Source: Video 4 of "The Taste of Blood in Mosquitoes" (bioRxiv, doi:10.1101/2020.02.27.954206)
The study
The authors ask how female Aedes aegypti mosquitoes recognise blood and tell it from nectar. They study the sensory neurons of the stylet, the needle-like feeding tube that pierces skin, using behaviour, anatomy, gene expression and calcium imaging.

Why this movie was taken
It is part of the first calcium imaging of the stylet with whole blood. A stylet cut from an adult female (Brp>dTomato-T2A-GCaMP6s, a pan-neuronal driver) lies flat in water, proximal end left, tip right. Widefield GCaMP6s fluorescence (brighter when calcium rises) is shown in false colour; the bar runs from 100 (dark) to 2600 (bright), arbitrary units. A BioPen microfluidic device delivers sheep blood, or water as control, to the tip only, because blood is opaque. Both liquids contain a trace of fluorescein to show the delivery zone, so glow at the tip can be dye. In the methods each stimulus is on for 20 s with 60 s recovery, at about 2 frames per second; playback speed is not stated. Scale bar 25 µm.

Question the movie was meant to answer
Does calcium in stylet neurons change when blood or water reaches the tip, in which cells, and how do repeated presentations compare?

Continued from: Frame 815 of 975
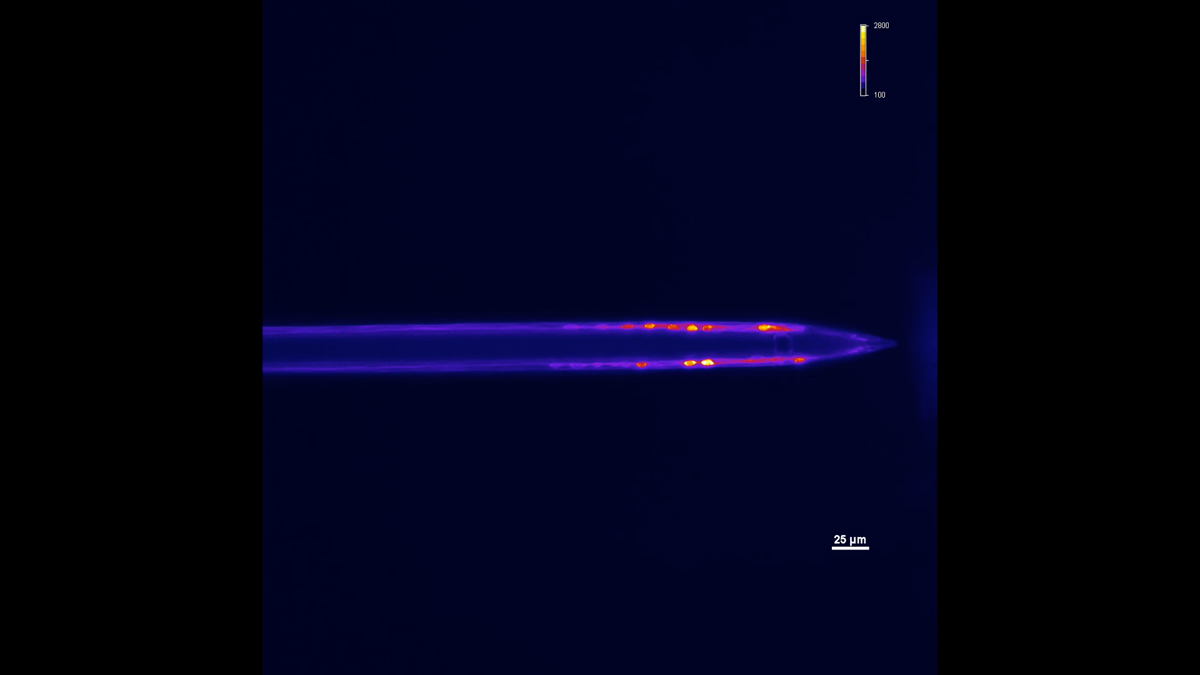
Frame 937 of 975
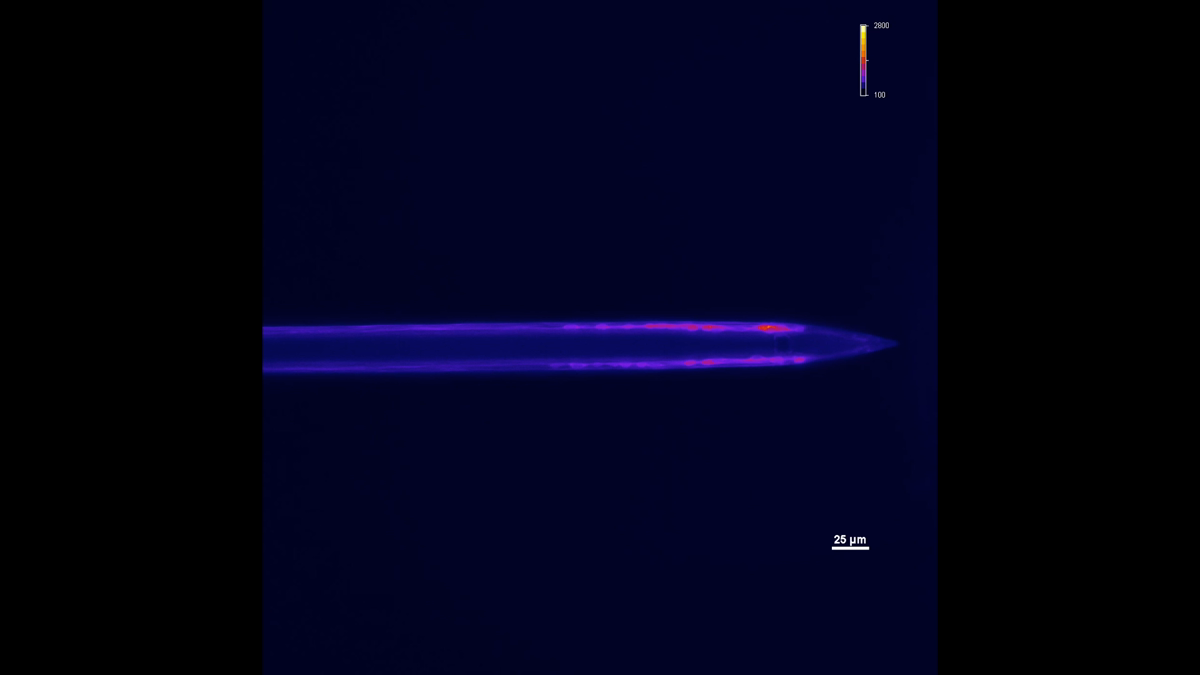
The blood-responsive neurons return to rest a third time, so their excitation remains reversible and tied to blood. By about 8 s after the last view, at roughly 0.4 s per frame, most somata have lost the bulk of their calcium signal and the strand running distally from the adjacent pair has faded. The pair lags again, its distal member longest, but nears baseline by about 18 s. This repeated order, with no visible lengthening of recovery, suggests that calcium extrusion is not being overwhelmed.

The brightest distal soma or cluster again reaches a low, about 17 s after blood leaves, then climbs over the final 30 s or so, and the most distal soma of the opposite row partly recovers too. Such an undershoot after all three blood pulses, largely confined to the same distal cells, makes a random focus shift unlikely. Afterhyperpolarisation or continued extrusion remains plausible, as does a reaction to the change from salty blood back to water.

Reversibility is therefore well supported in this stylet, but the exciting component of blood remains unidentified.

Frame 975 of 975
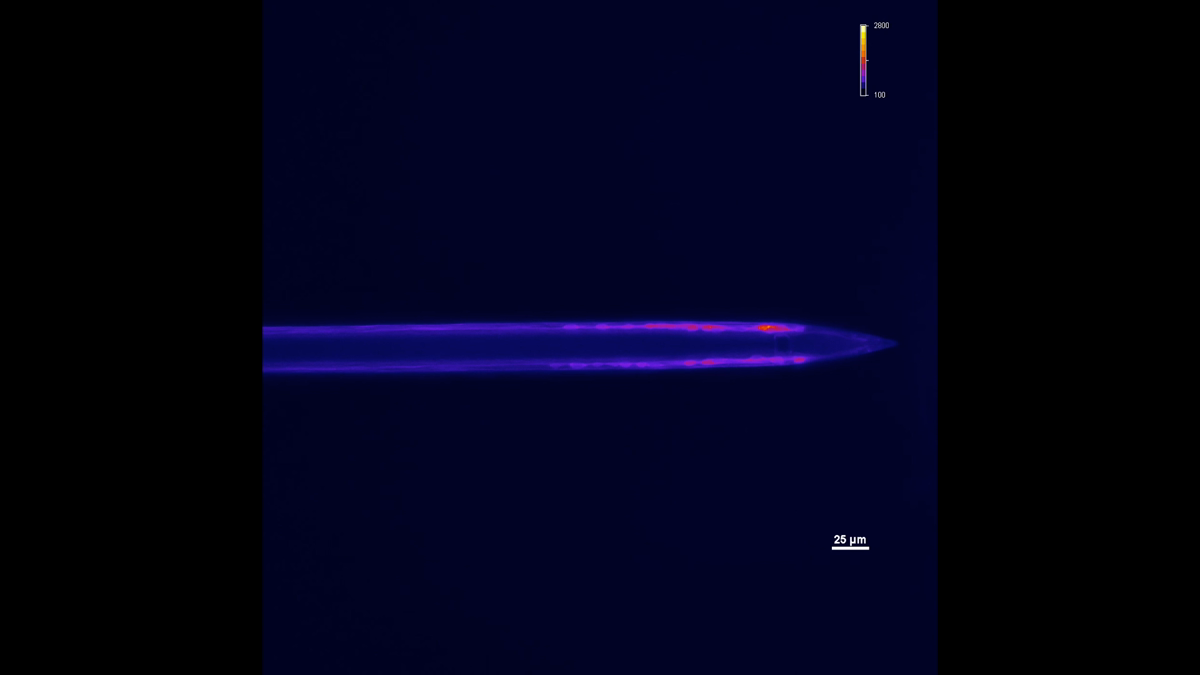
The stylet neurons are close to rest as the recording ends. Over these last 15 s or so, at roughly 0.4 s per frame, most somata change by no more than a couple of percent, the proximal strands stay steady, and no dye returns to the tip. The brightest distal soma or cluster still climbs by about 4% and the most distal soma of the opposite row by about 7%, so their recovery from the undershoot is nearly complete in the first and unfinished in the second. That fits a resting balance of calcium entry and extrusion being restored slowly after blood, and three pulses leave no visible lasting calcium overload.

Across the movie, a subset of neurons responds reversibly to blood three times, while a single earlier water pulse produces at most a rise of about 5% in a few cells. The sustained responders repeat almost unchanged, whereas the fast-adapting ones weaken with each pulse. Because water was not repeated between or after the blood pulses, sensitisation by blood is untested here. Separating taste from osmotic or viscous effects would need individual blood components and matched saline.

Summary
The female stylet carries its own sensory neurons: two rows of somata about 65 to 235 µm behind the tip, which probably send dendrites to pores near it. At rest their calcium is low, with rare small spontaneous events in single cells. Delivery labels read 21, 98, 175 and 250 s, giving about 0.4 s per frame; dye reaches the tip within about 2 s of each. Water, at 21 s, lifts a few cells by about 5% at most. Blood makes a subset of somata in both rows brighten within seconds, while some neighbours barely change. Some fade while blood is still present, probably by adaptation; an adjacent pair in one row stays near the top of the scale, and others climb slowly. When blood leaves, near 121, 197 and 272 s, most cells lose the bulk of their signal within about 10 s and the pair nears baseline by about 20 s, while several adapted cells first show a brief off-response. The cut stylet therefore detects blood peripherally, without the brain.

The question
Calcium rises strongly with blood and hardly with water, in a subset of somata well behind the delivery zone. Largely the same cells respond to all three blood pulses. Sustained and slow cells repeat with similar size, though saturation hides small changes in the brightest; fast-adapting cells shrink to about 35 to 50% of their first rise in the most affected by the third pulse. For this stylet the movie answers clearly: frames 177 to 351 show near-silence to water; 373 to 427, 571 to 625 and 761 to 815 show blood responses; 427 to 549, 625 to 747 and 815 to 975 show recovery. It answers only partly in other respects. Water came once and first, dye hides the tip, the second and third plumes covered less of the tip at first, and neither the exciting component nor the cell types are identified.

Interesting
1. Neurons differ in kinetics, and the fast-adapting ones also weaken over repeated pulses. Together they could signal both blood arrival and its continued presence. The decline is measured in unsaturated cells; desensitisation is likely, but weaker early exposure could contribute. Longer rests, matched plumes and single components (glucose, NaCl, NaHCO₃, ATP) would separate these.

2. Several adapted somata brighten again as blood is withdrawn, clearly after pulses one and three (frames 427, 815) and faintly after two, while sustained cells dim. Another stylet from this study shows the same bump in an adapting soma after blood. I am fairly sure of the event, not its cause: release from adaptation or inhibition, or a response to returning water. Blood-to-saline and saline-to-water steps would tell.

3. The brightest distal soma or cluster and the most distal soma of the opposite row dip roughly 10 to 25% below rest after each blood pulse, then climb, but not after water. They may have tonic calcium entry that is briefly suppressed. I am confident of the dip, less of its cause. dTomato ratio imaging would help exclude focus change; electrical recording and a saline-to-water step would separate afterhyperpolarisation from an osmotic effect.

